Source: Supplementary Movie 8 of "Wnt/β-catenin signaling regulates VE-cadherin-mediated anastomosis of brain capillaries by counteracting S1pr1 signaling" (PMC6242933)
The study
The authors film hindbrain capillaries, called central arteries (CtAs), growing in living zebrafish embryos, and block Wnt signalling at chosen times to test what it does in brain vessel growth.

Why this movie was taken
It shows the drug-treated condition, for comparison with DMSO-treated controls filmed separately. The embryo received the Wnt inhibitor IWR-1 from 29 hours post fertilization (hpf). Tg(fli1a:lifeact-GFP) labels the actin cytoskeleton of endothelial cells; the single channel is shown in grey, brighter meaning more lifeact-GFP signal. This is one panel, a zoom of Movie 7 on a region with two CtA sprouts. Dorsal view, anterior to the left. Confocal stacks were taken every 15 min; Movie 7 starts at about 32 hpf. The file has 49 frames, about 12 h if each is one time point. A small clock is at bottom right and a scale bar at bottom left; both are hard to read here.

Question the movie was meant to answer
With Wnt signalling blocked, how do the endothelial cells of neighbouring sprouts behave over time, and what happens between the sprouts?

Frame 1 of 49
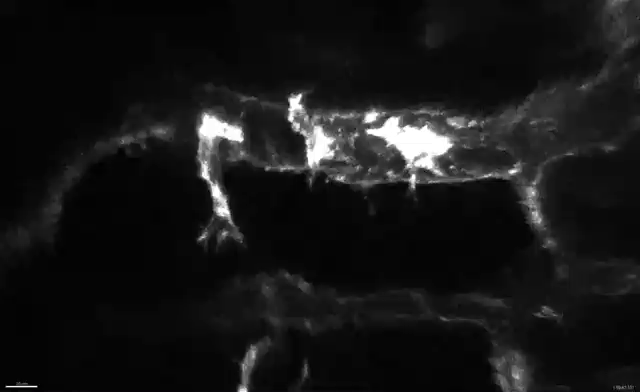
Endothelial cells on a hindbrain vein are beginning to build the central arteries (CtAs), about three to five hours into Wnt blockade. From other work, CtAs sprout from the dorsal wall of the paired primordial hindbrain channels from about 32 hpf, invade the neural tissue, and connect to the basilar artery or to one another, later carrying flow [PMC4456509, PMC12293849]. Tip cells lead with actin-rich filopodia, guided by VEGF and restrained by Notch, while following cells extend the stalk. Brain endothelium also needs Wnt/β-catenin signalling; IWR-1 stabilises Axin, so β-catenin is degraded. The test is whether neighbouring sprouts still grow, stay organised and connect without it.

The wide longitudinal vessel is probably one hindbrain channel, and the fainter parallel one the basilar artery near the midline. A fainter vessel already joins the two behind the sprouts, probably one of the older connections that line the hindbrain from below. Between channel and artery, an anterior sprout with a lifeact-rich shaft extends toward the midline and ends in a forked, spiky tip, so protrusive actin is present despite the drug. Two more lifeact-rich patches lie over the channel and send short filopodia medially. They are probably two younger CtA sprouts, making three on this side, and are foreshortened because they rise toward the viewer, although high reporter expression in individual cells would also make them stand out. I see no link between sprouts yet, and a single frame cannot show a Wnt effect.

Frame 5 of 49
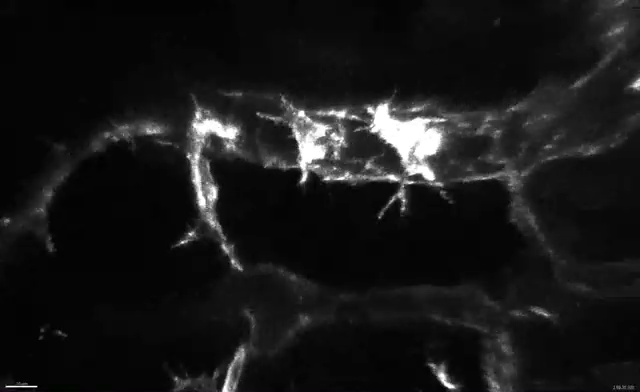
Under Wnt blockade, the anterior endothelial sprout goes from exploring to committing to one route over about an hour. Its fan of protrusions resolves into a main process that advances quickly toward the presumed basilar artery, then largely stops with its tip at or beside that vessel's edge, and a shorter side branch pointing anteriorly. The early advance followed by a stationary tip probably means it has reached its target and is adhering, but actin signal alone cannot show a junction or a lumen.

The other two sprouts mostly change shape in place. The middle one replaces its blunt lateral end with thin filopodia, some pointing anteriorly, while the posterior one keeps its bulky body over the channel and, late in the interval, pushes out a forked medial protrusion. Actin-driven probing therefore persists, with little movement of the cell bodies so far. Their filopodia narrow the gap, but I see no clear bridge distinct from the channel wall beneath them.

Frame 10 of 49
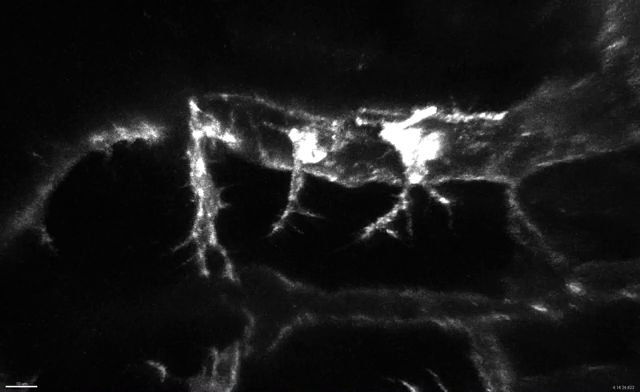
The two neighbouring sprouts have moved from probing near the channel to invading the hindbrain, so another hour and a quarter of Wnt blockade has not stopped tip-cell extension here. In embryos lacking Gpr124, which relays Wnt7 signals, tip cells fail to leave the channel at all [PMC4456509]; these sprouts had probably been specified before the drug acted, or the block is partial. The middle sprout steadily lengthens a thin stalk toward the midline, then branches at its tip. The posterior sprout drives one medial arm forward quickly, then slows and ramifies, while its second arm stays short. It also sends an actin-rich process posteriorly along the channel's lateral edge, so its protrusion is not confined to one front. Both bright bodies remain over the channel, probably because the leading processes are outrunning the cell bodies, though nuclei are unlabelled.

The posterior arm slants anteriorly and the middle sprout puts a filopodium posteriorly, so they now approach each other away from the channel wall, but a gap remains. This could be mutual exploration or a shared guidance field.

The anterior sprout's tip has split again and its shaft has widened, so my earlier reading of a committed, adhering tip was premature.

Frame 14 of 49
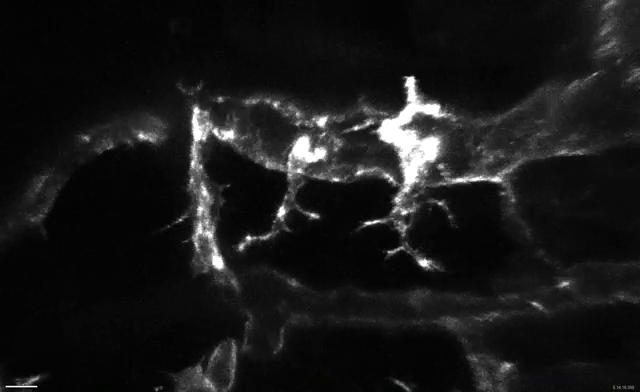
The posterior sprout is switching its leading process, which shows that an early protrusion does not yet fix the growth path. Its anterior-slanting arm shoots out a long filopodium, then withdraws most of it within about 15 minutes. The thin central process meanwhile lengthens, thickens and branches to become the new front, now bending posteriorly. Laterally, the process along the channel shortens while another grows away from the midline. The cells are probably redistributing actin among competing protrusions, stabilising some and withdrawing others.

This reverses much of the approach between the middle and posterior sprouts: I see no lasting contact, and the middle sprout's posterior filopodium has become stubbier. Its main tip instead turns anteriorly and nearly reaches the anterior sprout. That sprout has consolidated its forked end into a broader front, with a process reaching the presumed basilar artery's edge, though a true junction is unproven.

Wnt blockade has not stopped protrusion; whether it destabilises direction needs the DMSO control.

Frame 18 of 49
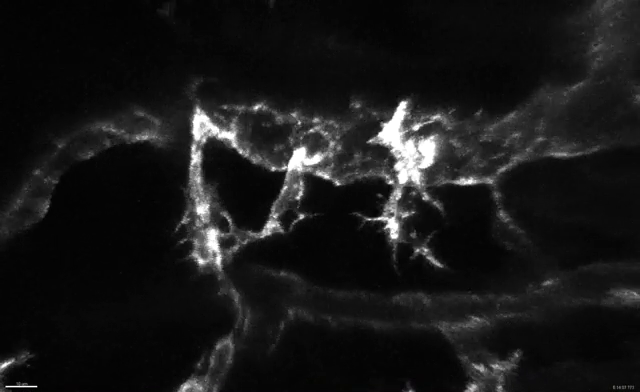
The middle sprout has made contact with the anterior sprout, so endothelial cells of neighbouring sprouts can still meet under Wnt blockade. Its tip reaches the anterior sprout's side within about 15 to 30 minutes, and the link then persists and broadens into several strands enclosing small gaps. That suggests filopodial contacts are being reinforced by actin and adhesion, as in tip-cell anastomosis elsewhere, but lifeact shows neither VE-cadherin junctions nor a lumen, and overlap in depth remains possible. The middle stalk also widens behind the tip, probably as cell body material moves in from the channel.

The anterior sprout now puts out many short filopodia around the contact, while its medial process extends along the presumed basilar artery's end toward a vessel across the midline.

The posterior sprout gains no net ground: its lateral process shortens and its posterior-bending front partly withdraws, then probes again. It and the middle sprout point filopodia at each other, but a gap remains.

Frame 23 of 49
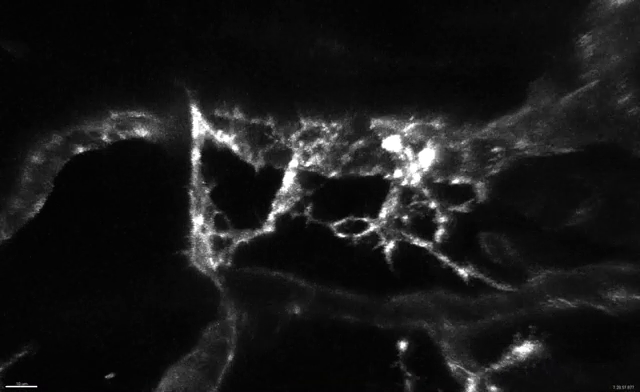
Endothelial cells of the middle and posterior sprouts now bridge the gap they had been probing, making a second inter-sprout contact under Wnt blockade. Filopodia from both sides appear to meet as a very thin thread after about 45 minutes. By the next frame it is continuous; then it thickens on the posterior sprout's side and splits around a small gap. Actin-rich strands are probably reinforcing a tip contact, but the link to the middle sprout stays slender and may not be stable.

The posterior sprout also commits its posteriorly bent process, which advances to the presumed basilar artery's edge, while its second arm elongates and briefly appears to touch that process. Just behind it, the older vessel joining the channel to the artery is pruned. It stays continuous for about 30 minutes, then parts within the next 15, leaving a stub that shortens onto the channel and a closed ring of endothelium stranded near the artery. Pruning in other zebrafish vessels resembles fusion in reverse, with the lumen collapsing and cells withdrawing into the parent vessels [PMC4401649], so connections are being lost here as others form. A side branch of the posterior sprout then appears to join the stub.

The anterior-middle link persists and the anterior front carries fewer filopodia, consistent with contact-induced quieting. Near it, the vessel across the midline widens, possibly from lumen expansion.

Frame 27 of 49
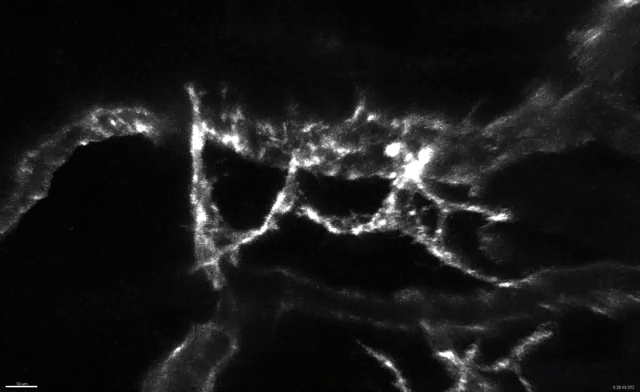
Under Wnt blockade, the endothelial cells are turning the thread between the middle and posterior sprouts into a sturdier link over this hour. The small gap within it narrows step by step and closes, leaving one thick, lifeact-rich strand. Its separate filopodia have probably zipped together as adhesion and actin spread along them, although a lumen remains unproven. The strand's join to the middle stalk stays narrow, so this contact could still give way.

The posterior sprout's medial process thickens and now merges with the edge of the presumed basilar artery, consistent with a maturing connection. A medial filopodium on the same sprout comes and goes, while its side branch lengthens past the stub on the channel and seems to lose contact with it, so stabilisation is selective.

The middle-anterior link also compacts, and a process now projects beyond the anterior shaft. However, the narrow neck from the anterior sprout to the vessel across the midline fades, suggesting thinning, detachment or movement out of focus.

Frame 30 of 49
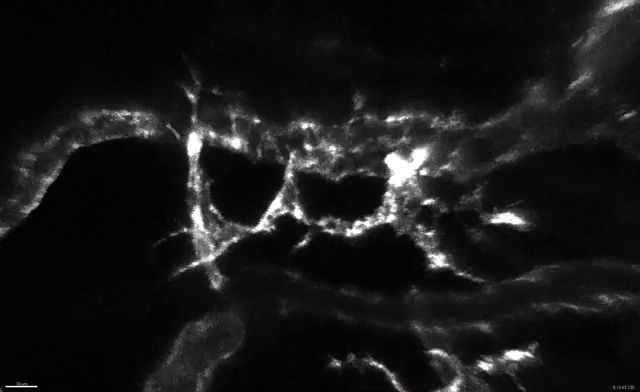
Under Wnt blockade, the endothelial cells hold the link between neighbouring sprouts while the posterior sprout's other outgrowths weaken. In the first 15 minutes, the narrow join at the middle stalk widens into a triangular, lifeact-rich junction. It then slims a little over the next half hour but stays continuous, with a short new filopodium probing medially beside it. The join is sturdier than a bare filopodial thread, yet it remains the link's weakest point, so its adhesion may still be immature.

The posterior side branch meanwhile becomes beaded, then loses visible continuity with the sprout, leaving an actin-rich tip apparently stranded beyond a fading stub. The strand joining it to the medial process also disappears. The shaft may have broken, or a cell may be moving away on a tether too thin or deep to see.

The medial process pulls its bulk back into a bright clump, leaving a thin thread to the presumed basilar artery, so my "maturing connection" was premature. Contraction or competition with the stabilised link could explain this.

The anterior sprout regains anteriorly directed filopodia, so its quieting was temporary, while the vessel across the midline now ends bluntly, supporting detachment.

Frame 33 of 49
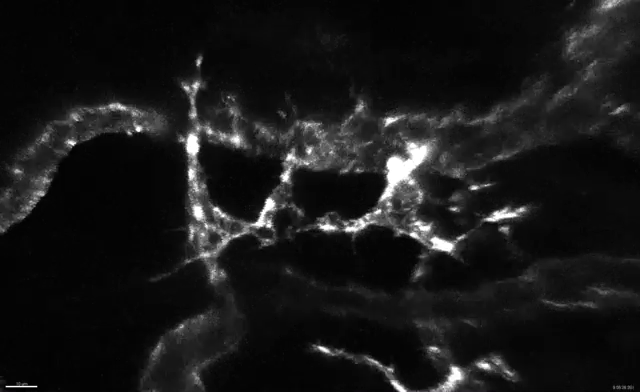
Under Wnt blockade, the endothelial cells briefly let go of much of the middle-posterior link while re-forming contacts elsewhere. Over about 30 minutes, the link's broad junction at the middle stalk opens into thin loops and the strand tapers almost to a gap there; 15 minutes later a faint thread spans it again. Actin is probably leaving a contact whose adhesion never matured, and new probing then begins across the same place, though a shift in depth could hide a surviving join.

The posterior sprout withdraws its thread from the presumed basilar artery, concentrates lifeact at the blunt end of that process, and grows a new medial protrusion that stops just short of the artery. From the blunt end, another thin process extends and reaches the stranded tip, favouring a tethered cell over a broken-off fragment.

The anterior sprout's tip again joins the vessel across the midline through a visible neck. The apparent detachment was therefore temporary or a focus effect; a lumen through this neck remains unproven.

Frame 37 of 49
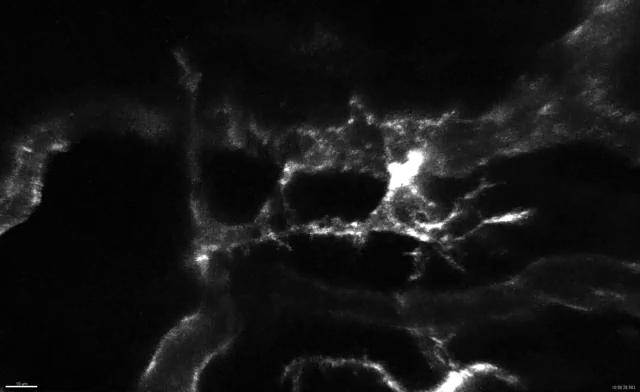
Under Wnt blockade, the endothelial cells rebuild the middle-posterior link they had nearly lost, so it is a labile contact rather than one being dismantled for good. Within about 15 to 30 minutes, the strand's thin thread crosses the taper and meets the loops at the middle stalk's base, and the join brightens to about the level it had before it weakened. It stays continuous, although fainter, to the end of the interval. Residual adhesions or new filopodial contact could explain this; a junction remains unproven.

The posterior sprout redistributes actin from its bright medial end into branches. One runs posterolaterally, another continues to the stranded tip, strengthening the tether reading. Its medial protrusion approaches the presumed basilar artery, perhaps touching briefly, but finally ends short, so that connection still fails to stabilise.

The anterior sprout keeps its midline neck until the last frame, where it, the middle stalk and the nearby channel all dim; this probably reflects a focus or sample shift, not regression.

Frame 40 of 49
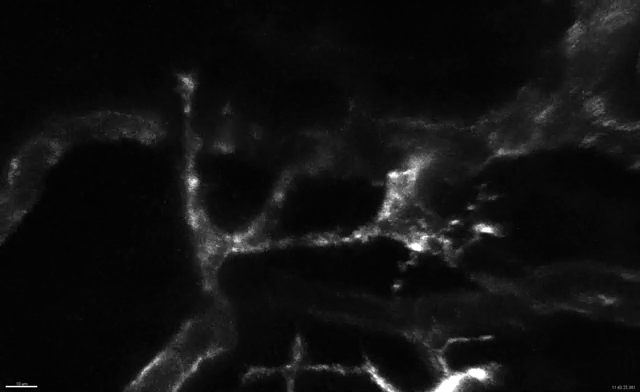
Under Wnt blockade, the endothelial cells now consolidate the middle-posterior link while the posterior sprout gives up its free processes. The fine thread evens out over 30 to 45 minutes, and the strand becomes a nearly filopodia-free cord that meets the middle stalk and the anterior sprout at one node. The contact I called labile therefore looks firmer. Actin has probably reorganised from probing to a tensioned, adherent cable, though a lumen remains unproven. The middle stalk looks smoother and thicker, but it is now out of focus, so I cannot take that as widening.

The posterior sprout's bright body opens into a ring, then dims, suggesting that its dense actin disperses, perhaps as the cell body stretches toward the link; loss of focus may add to the dimming. One thin medial process appears to touch the presumed basilar artery, but within about 15 minutes it and the side branches break into beads, while the tethered tip shortens toward the sprout. Retraction or local cell damage could explain this.

The anterior sprout brightens again with its neck to the midline vessel intact, supporting a temporary focus shift rather than regression.

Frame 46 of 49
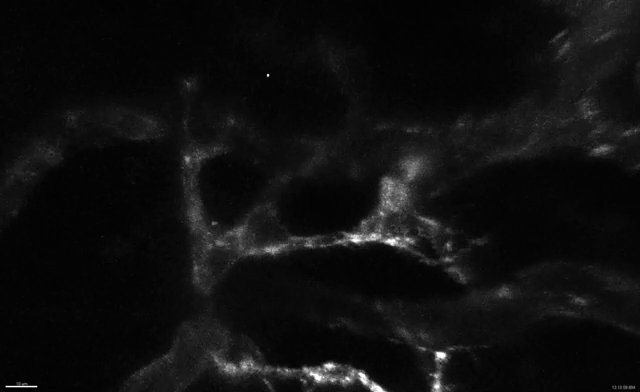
Under Wnt blockade, the endothelial cells keep the middle-posterior link for another 90 minutes and make it part of a continuous edge. The cord stays unbroken while lifeact concentrates along the posterior sprout's medial margin, probably as a tensioned actin cable. Within 15 minutes the tethered tip is no longer separate and a small actin-rich loop lies beside the sprout, so it was probably drawn back in. The beaded medial process shortens to a stub and disappears within about 45 minutes; then one posteromedial process grows along the line of that margin, ending short of the presumed basilar artery. The sprout's bright body becomes smoother and triangular, so retraction and remodelling now fit better than the cell damage I raised.

At the node, the middle stalk spreads into a broader web. It, the anterior sprout and the channel fade through the middle of the interval, and the anterior sprout brightens again by the end, so focus explains this better than cells leaving the channel. The anterior sprout's midline neck fades again, so that connection remains uncertain.

Across the midline, another actin-rich process reaches the neighbouring vessel and thickens, suggesting a further contact; a lumen remains unproven.

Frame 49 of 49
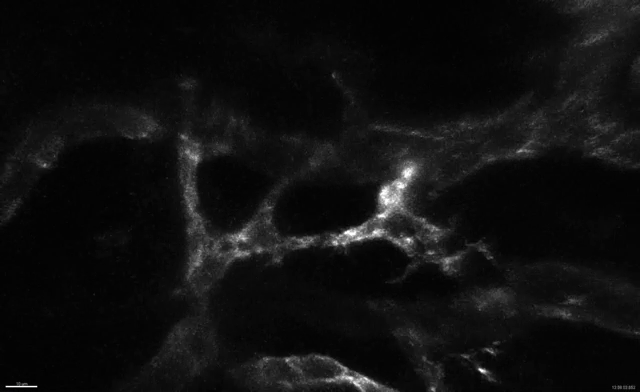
Under Wnt blockade, the endothelial cells keep their two inter-sprout links to the end, but the middle-posterior cord becomes less like the tensioned cable I proposed. Its sharp medial lifeact line breaks into a broader, patchy band, and new filopodia appear beside the middle stalk and, last, on the posterior sprout. The cells are probably turning actin back toward protrusion while adhesion holds.

The posterior sprout's body brightens and narrows laterally. Its posteromedial process nearly reaches, perhaps touches, the presumed basilar artery after about 30 minutes, then ends in free filopodia 15 minutes later, so that connection again fails to stabilise.

Across the midline, the thickened process opens into a broader profile with bright edges, possibly a lumen or flattened cells, and its join to the neighbouring vessel fades.

Overall, these sprouts can extend and meet without Wnt, but contacts repeatedly weaken and re-form. Immature junctions would explain that; showing Wnt dependence needs the DMSO control, and patency needs junction and lumen markers.

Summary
CtA sprouts grow when endothelial tip cells extend actin-rich processes from the hindbrain channel, keep some, withdraw others, and join vessels or neighbouring sprouts. The clock runs from about 2 to 14 h and is shared with the DMSO control; its zero is not stated, so the start is about three to five hours into blockade. In elapsed time, under IWR-1 the middle and posterior sprouts invaded medially by about 2 h, then the posterior sprout switched its leading process (3.25 h). The middle sprout contacted the anterior one at about 3.75 h, and this link persisted. A thread joined middle and posterior sprouts at 5–5.25 h, just as an older vessel between channel and basilar artery was pruned. The thread thickened until about 6.75 h, nearly parted at 7.75 h, was regained by 8.5 h and formed an even cord by 9.75 h. It lasted to 12 h, its late edge turning patchy and regrowing filopodia. The posterior sprout's apparent contacts with the presumed artery did not last, and some may have been overlap in depth. By the end, the sprouts formed an actin-rich arcade, with no visible tube.

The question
With Wnt blocked, endothelial cells still extend filopodia, turn toward neighbours and meet (frames 10–23). Between middle and posterior sprouts, the bridge thickens (22–28), weakens almost to a gap (32), is regained (35) and persists as a cord (40–49). The anterior-middle link is steadier (16–49). Neither becomes a tube in the roughly 8 and 7 h after contact. In the matching region of a DMSO control, the anterior and middle sprouts touch at clock time 2–2.5 h, round into a smooth loop and look hollow by 3.75 h. A second control pair, joined at about 3.5 h, looked tubular only by 8–9 h, so control timing varies. The drug embryo's first contact comes over 3 h later than the control's, so this comparison fits delayed joining and tube formation rather than failed growth. It is one embryo each. Across the midline of this same drug-treated embryo, a process meets its neighbour at about 10.25 h and looks hollow by 11.75 h, so tube formation is probably not abolished. Immature junctions could explain the delay; lifeact shows neither junctions nor patency.

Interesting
First, the posterior sprout keeps its neighbour link while losing contacts with the presumed artery (frames 27–49). Endothelial cells may adhere better to sprout partners, or tension from the retained link may pull other processes back. The pattern is fairly clear, the cause uncertain. Imaging VE-cadherin and laser-cutting the link would test it.

Second, a posterior side branch beads, leaves an actin-rich tip apparently stranded (frame 30), then regains a connection (33–37), shortens (40) and gives way to a loop beside the sprout (41). A thin tether is likely; breakage or depth shift is possible. A mosaic membrane marker with finer z-sampling would distinguish them.

Third, the vessel joining channel and artery is pruned between frames 20 and 21, leaving a closed ring of endothelium, while sprouts nearby make and loosen contacts. Pruning elsewhere resembles fusion in reverse [PMC4401649], so Wnt loss might disturb fusion alone or tip the balance toward separation. The pruning is clear; any link to Wnt is a guess. Comparing when these vessels part in DMSO and IWR-1 embryos, with a flow tracer, would test it.

